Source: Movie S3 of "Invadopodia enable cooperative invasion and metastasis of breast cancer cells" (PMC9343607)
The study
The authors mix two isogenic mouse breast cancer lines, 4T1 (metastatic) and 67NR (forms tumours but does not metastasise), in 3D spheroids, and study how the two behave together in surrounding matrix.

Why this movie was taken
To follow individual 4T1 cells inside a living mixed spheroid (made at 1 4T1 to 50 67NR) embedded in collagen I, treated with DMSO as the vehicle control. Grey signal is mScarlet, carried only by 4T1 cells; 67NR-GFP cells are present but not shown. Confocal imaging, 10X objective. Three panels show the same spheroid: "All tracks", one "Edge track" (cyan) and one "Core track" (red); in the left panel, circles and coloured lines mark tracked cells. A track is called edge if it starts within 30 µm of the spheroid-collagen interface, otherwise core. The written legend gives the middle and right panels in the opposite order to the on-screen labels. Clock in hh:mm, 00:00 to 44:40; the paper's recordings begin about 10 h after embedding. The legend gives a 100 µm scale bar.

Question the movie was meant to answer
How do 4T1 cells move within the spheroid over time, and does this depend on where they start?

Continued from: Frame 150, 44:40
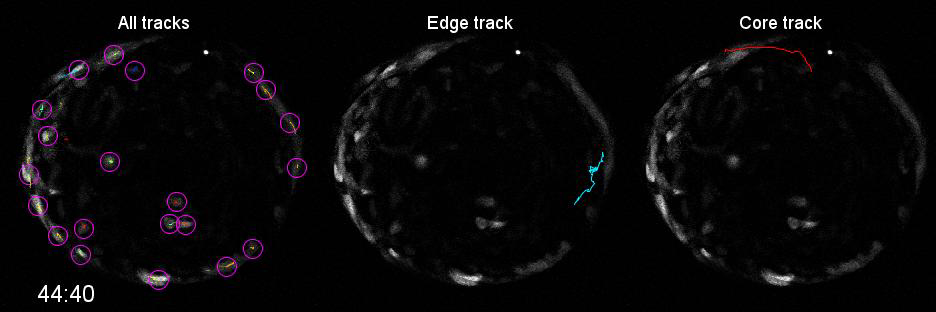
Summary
The spheroid behaves like a crowded, fluid tissue: 4T1 cells crawl among unseen 67NR neighbours, and the collagen interface acts as a track. Actomyosin protrusion, integrin grip and cadherin contacts are the likely machinery, though none is labelled; in culture 4T1 cells have E-cadherin, while 67NR cells lack it and have N-cadherin (PMC11391819). Many 4T1 cells already line the rim at 00:00. Rim cells first extend and withdraw along it (01:40–05:20), then complete crawl cycles by 08:00, gliding in bursts and in opposing directions. On the right, one cell leaves the rim from about 11:00, lies more than a cell length outside by 17:00, pauses there, then turns back and rejoins the rim by 24:00. Deeper cells mostly change shape or rearrange locally. The core example, tracked from 18:00, reaches the outer layer by 22:40–24:40, turns, and glides fastest between about 28:20 and 31:20, stopping by 33:00. The edge example, tracked from 18:40 to 36:00, creeps slowly along the boundary. By 42:00 a continuous band of 4T1 signal covers the upper-right rim. The spheroid's radius grows by about a tenth, probably through growth. The outer zone holds about 70% of the mScarlet signal in this plane both early and late, dipping near 09:00, so the rim is enriched from the start rather than filled from the core; scattering in the core may exaggerate this.

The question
Partly answered. 4T1 cells move mainly along the interface, wherever the two examples start. The core example travels about one and a half times as far around the rim as the edge example and includes a faster run (28:20–31:20); both also end further out, by more than spheroid growth alone suggests. So the clear difference is that the core cell first had to reach the rim (18:00–24:00), after which it moved like an edge cell. Starting position does not fix behaviour: the central group stays deep (27:20, 37:20, 44:40), and a rim cell went out into the collagen and came back (11:00–24:00). The core example also began only a cell length or two inside the rim, so travel from deep core to edge is not shown. One focal plane, short tracks and one example of each kind prevent a general comparison.

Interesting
1. One 4T1 cell leaves the spheroid and returns. I am confident of the movement, because the signal can be followed through nearly every frame, less so of its cause and of whether a hidden process kept it attached. Pure 4T1 spheroids shed single cells into 3D collagen within hours (PMC11391819), so 67NR neighbours or this gel may restrain exit here. Varying the 4T1:67NR ratio and collagen density, imaged in 3D with labelled collagen, would separate these.

2. Collagen grip may hold cells at the rim. In the same study's agarose movie, a matrix offering little adhesion, four example edge cells move, and three of them go inward by about a cell length or more; here the edge example stays at the boundary. Yet some cells just inside the rim also move parallel to it (35:20, 41:00), so crowding could guide them too. Confidence is moderate. Integrin β1 blockade with both lines and collagen visible would test this.

3. 4T1 neighbours meet and part repeatedly (24:00–31:20 on the right), suggesting weak or rapidly renewed adhesion that lets cells pass one another. Confidence is moderate, because focal overlap can mimic contact; the same overlap makes apparent divisions (27:00, 39:00) unreliable. Tagged E-cadherin, a chromosome marker and multicolour 4T1 cells would show which are real.

